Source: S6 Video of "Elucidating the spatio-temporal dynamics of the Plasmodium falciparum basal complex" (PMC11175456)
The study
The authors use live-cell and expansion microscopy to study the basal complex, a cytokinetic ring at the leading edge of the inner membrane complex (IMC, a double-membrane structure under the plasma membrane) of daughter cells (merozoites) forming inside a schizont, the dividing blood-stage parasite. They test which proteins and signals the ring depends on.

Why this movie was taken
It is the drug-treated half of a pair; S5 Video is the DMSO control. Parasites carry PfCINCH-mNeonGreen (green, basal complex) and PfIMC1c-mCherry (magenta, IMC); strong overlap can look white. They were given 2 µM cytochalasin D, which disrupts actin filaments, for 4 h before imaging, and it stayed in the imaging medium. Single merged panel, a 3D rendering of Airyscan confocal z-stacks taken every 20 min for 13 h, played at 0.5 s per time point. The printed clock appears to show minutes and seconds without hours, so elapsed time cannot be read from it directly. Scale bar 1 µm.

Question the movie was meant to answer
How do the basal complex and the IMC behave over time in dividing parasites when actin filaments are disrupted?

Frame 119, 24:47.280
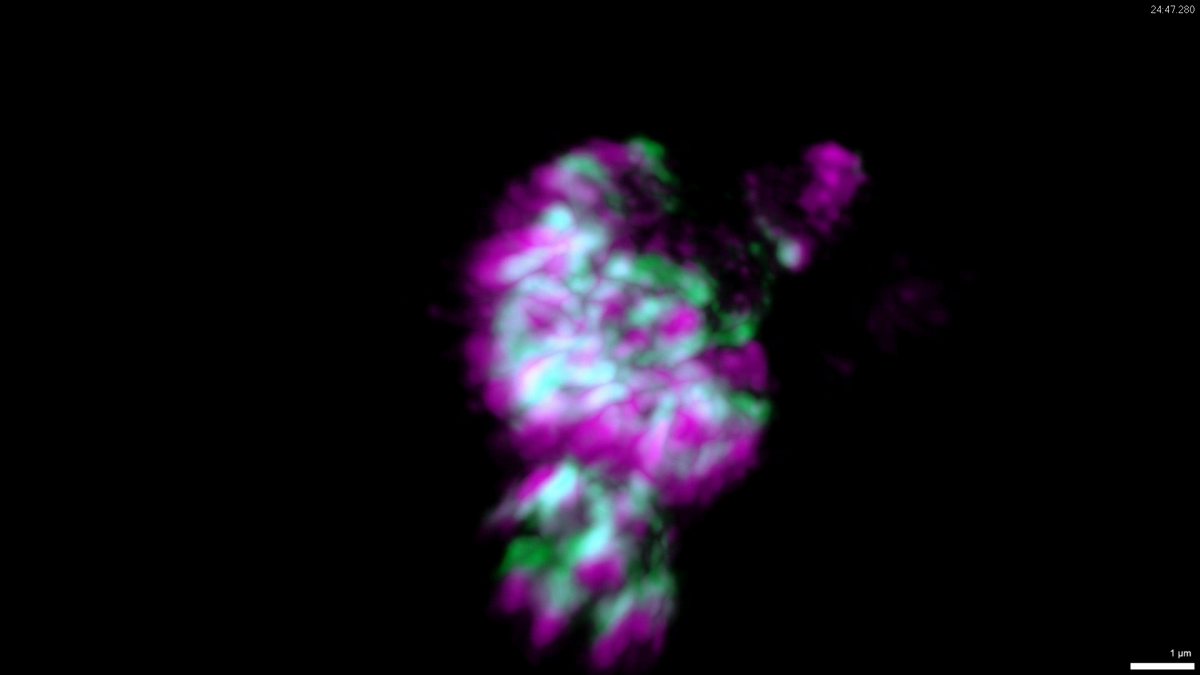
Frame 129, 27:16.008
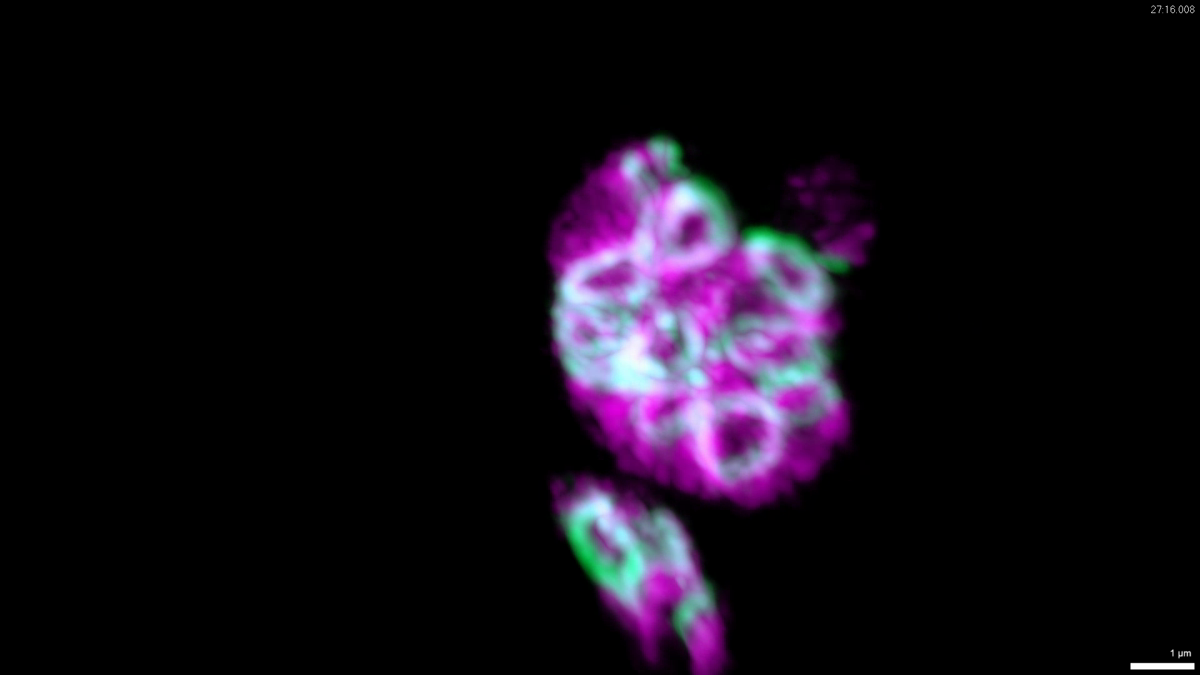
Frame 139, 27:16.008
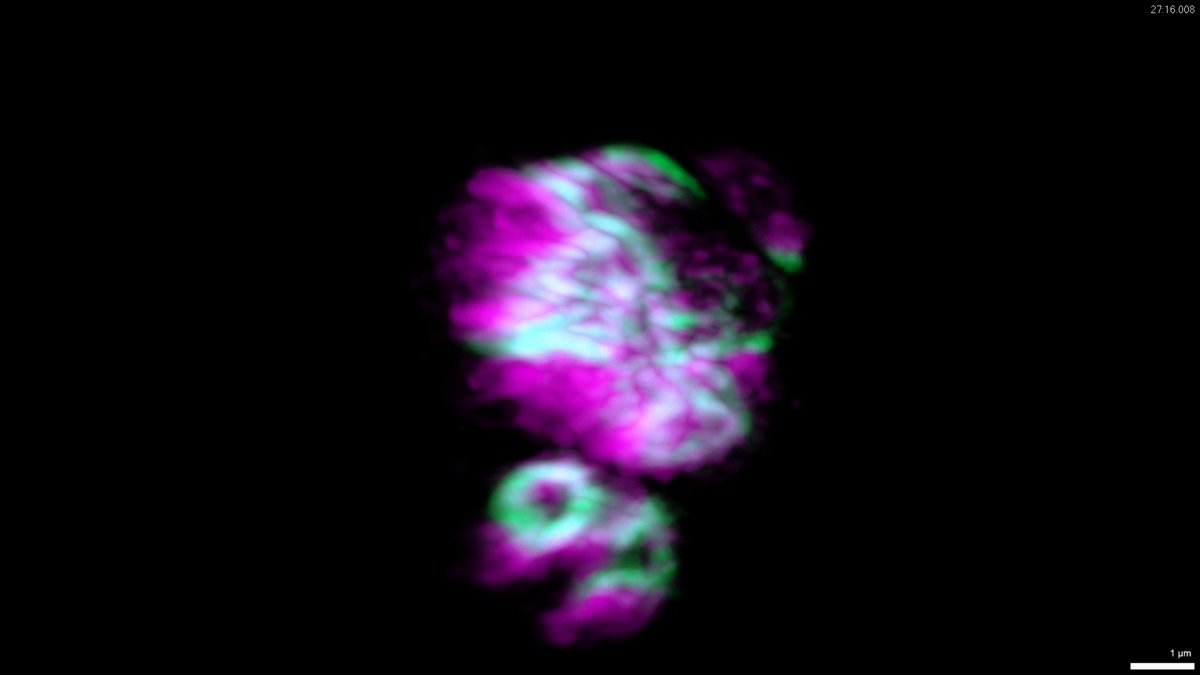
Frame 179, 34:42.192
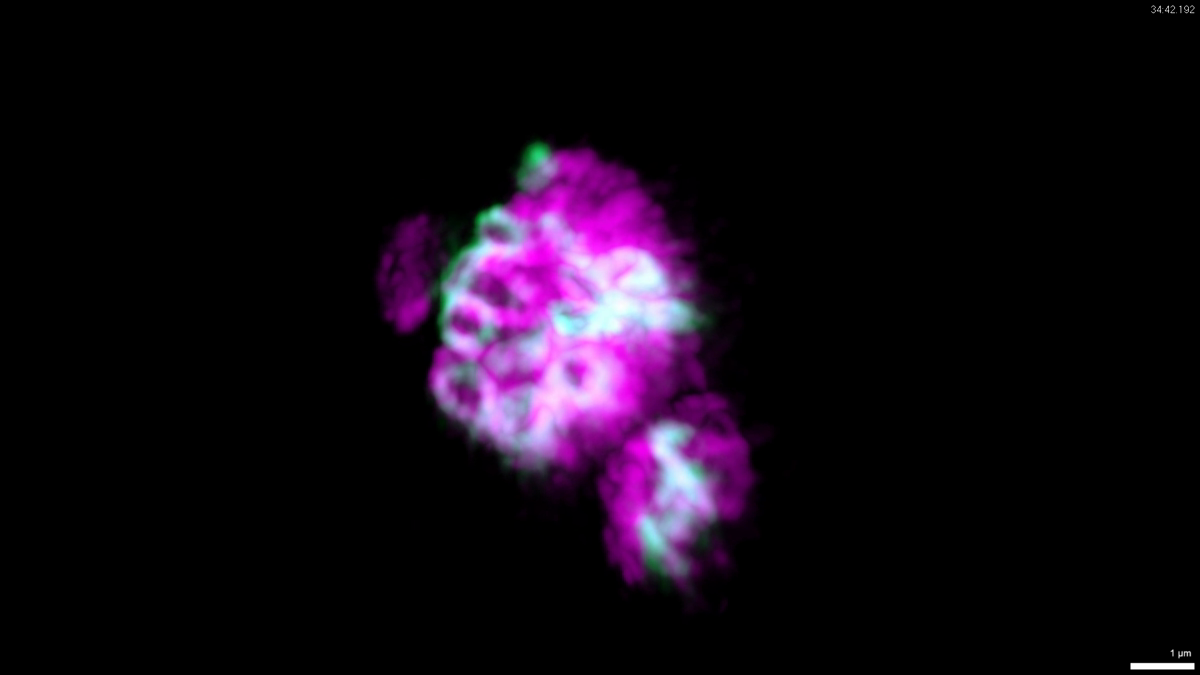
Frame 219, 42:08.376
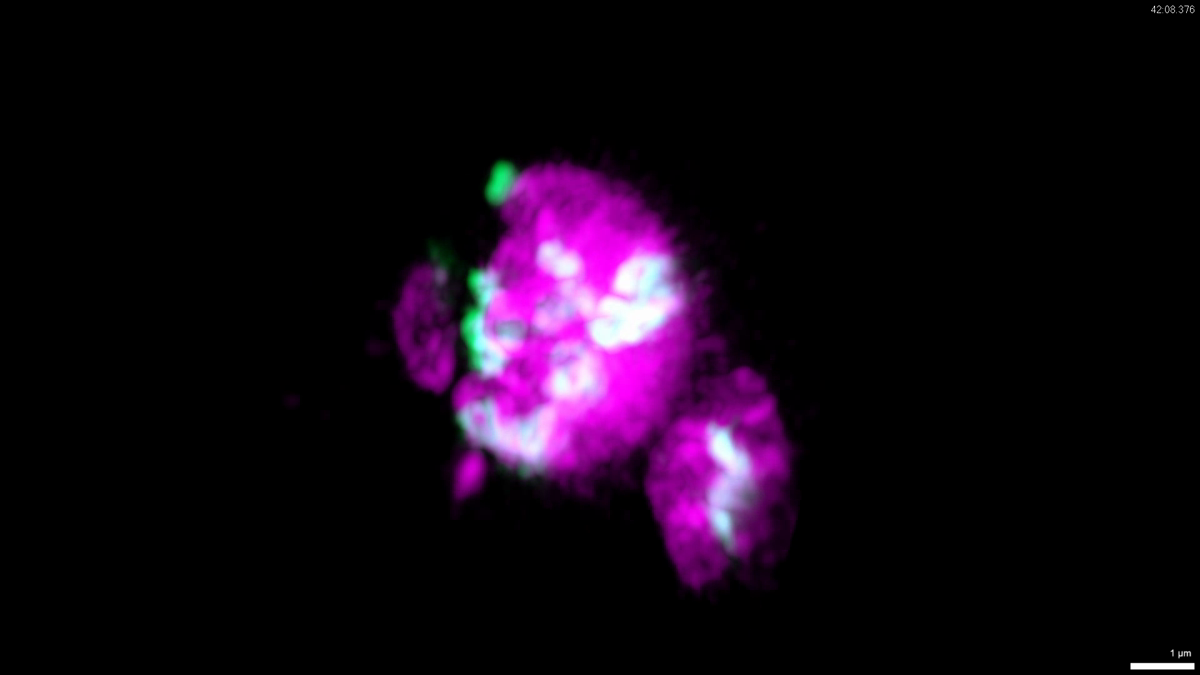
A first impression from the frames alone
A PfIMC1c-free compartment with speckled PfCINCH-channel signal sits off-centre and ends as a body outside the daughters. The frames show a dark pocket with speckles in the PfCINCH channel (118-139), haze in the gap beside the dim body (208-253), a PfIMC1c-poor zone running from the middle to the margin and ending in a speckled patch (298-308), then a rounded speckled body roughly 0.8 µm across with little PfIMC1c (309-316). Faint speckle also lies in the empty zone between the rings and the isolated bar early on. Linking these into one structure is inference. It could be an eccentric residual body or food vacuole that collects discarded basal complex protein and is displaced as the daughters separate. An off-centre residual body would also explain why compact basal ends do not gather at one centre. Autofluorescence from the food vacuole is a serious alternative.

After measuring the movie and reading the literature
Faint green signals are probably ordinary division rings
In one drug-treated malaria schizont, faint green signals read as a single waste compartment cannot be linked: one looks like a tilted division ring, and the last one still carries the daughter-cell membrane marker and resembles another division ring seen earlier at the edge.

What cannot be tested comes first: without brightfield, an untagged control or the raw stack, none of these signals can be identified for certain, and all come from one schizont.

In a schizont, daughters grow inward, each led by a PfCINCH ring. Until the rings close, shared cytoplasm with the food vacuole lies between them; the remnant is the residual body. The first reader proposed that faint PfCINCH-channel signals are one PfIMC1c-free compartment that ends outside the daughters.

The signals exist, but nothing links them, and PfIMC1c is not absent. The pocket of frames 118-139 has PfCINCH at about 8% of ring brightness and weak PfIMC1c. Open PfIMC1c-poor spaces occur in 2 of 2 DMSO movies judged, with haze in one (S10) and almost none in the other (S5). The two pocket channels agree well at frame 119 (0.76) but poorly at 139 (0.26), so stray ring light is not the whole answer.

The haze of frames 208-253 opens into a loop when the rendering turns within one time point. A completely closed hole appears in 2 of 5 tested frames, and two peaks 0.48 µm apart are present before the turn. I read it as a tilted basal-complex ring on the dim outlying daughter, at 0.75. That it is the same ring as the early bar is inferred.

The last body (309-316) is 0.56 µm across, no more textured than other blobs, with PfIMC1c near 100 grey levels, like the dim daughter (71-109). Its PfIMC1c:PfCINCH ratio of 0.71 is the lowest of nine blobs in its frame, which speaks against an average daughter. But a compact PfCINCH spot at the schizont edge earlier has ratios of 0.23-0.75 and similar size in 9 of 9 sampled frames, so a low ratio does not mark a different compartment. A contracted basal complex at the edge is favoured at 0.65.

The paper's Fig 7A shows this schizont but stops before the last body. It reports normal contraction under the drug. S7 Fig shows apicoplast collapsed into the central space under the drug, so the centre is altered, though not in PfCINCH. In Fig 4 and S1, material reaching the likely residual body is PfMyoJ or PfSLACR while PfCINCH stays on merozoites. Electron microscopy of schizonts already describes a food vacuole pushed to one edge during segmentation.

The linked compartment is not supported. One green-rich body, at one time point in one schizont, stays unidentified.

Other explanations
A. Eccentric residual body collecting PfCINCH (0.07 for the whole sequence; 0.2 for the final body alone). For: the final body is green-rich, peripheral and appears as daughters separate; weak central haze in S10 frame 300. Against: PfIMC1c is present; the haze shows a loop; the edge-spot control removes the argument from low R/G; in S1 and Fig 4 what moves to the likely residual body is PfMyoJ or PfSLACR.

B. Food-vacuole autofluorescence (0.1 for the pocket, 0.05 for the final body). For: weak signal in both pocket channels. Against: S5 central space near zero; final body is twice as bright in green as in red at its centre. Not excluded: no untagged control.

C. Smeared or out-of-focus ring light, or rendering speckle (0.35 for the pocket; 0.15 for the haze loop). For: strong axial stretch in side views; loop closes only in the turned views. Against: two separated peaks are already present before the turn, at frame 253.

D. Residual body displaced because of the drug (0.04). One drug-treated schizont with no measured position comparison. EM of untreated schizonts already shows an off-centre food vacuole. The drug does alter central contents: S7 Fig C shows apicoplast collapsed into the central space, so a drug effect on the centre is possible in principle, but that mark is not PfCINCH.

E. Merozoite or debris from outside for the final body (0.1). Dim bodies are cut by the volume edge in places.

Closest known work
Nearest opened: PMC11175456 (source, passages and figures). Same: basal-complex material (PfMyoJ, PfSLACR) collects in a likely residual body. Differs: not PfCINCH, which stays at about 50% or more on merozoites.
PMC7302870 (opened, passages): volume EM; food vacuole near the centre but pushed to one edge during segmentation, central when fully segmented. Same: off-centre compartment without drug. Differs: EM, no PfCINCH.
PMC5557482 (opened, passages): actin-1 knockout merozoites stay conjoined and attached to the food vacuole. Differs: no PfCINCH body in the passages read.
PMC6522492 (opened, passages): PfCINCH ends exclusively at the basal end of merozoites.
PMC6688858 (opened, passages): F-actin highest around the food vacuole; PfCINCH not addressed.
PMC4760376: search result only, not opened.
Left as new: nothing established; only an unidentified peripheral body in 1 of 1 drug schizont at 1 time point.

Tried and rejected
Linking pocket, haze, patch and final body through time: rejected, views turn within time points and 308 to 309 rearranges the cluster. Using the final body's low R/G as evidence of a non-daughter compartment: rejected by the edge-spot control. Calling the haze a firm ring: weakened, closed hole in 2 of 5 frames. First crops missed the final body and were redone (then 13). Automatic search for the dimmest patch inside the ring hull fell at the hull edge or outside the rings in this movie and S7, so those rows were dropped. Literature searches on food-vacuole autofluorescence and on cytochalasin with residual-body position gave no direct match.

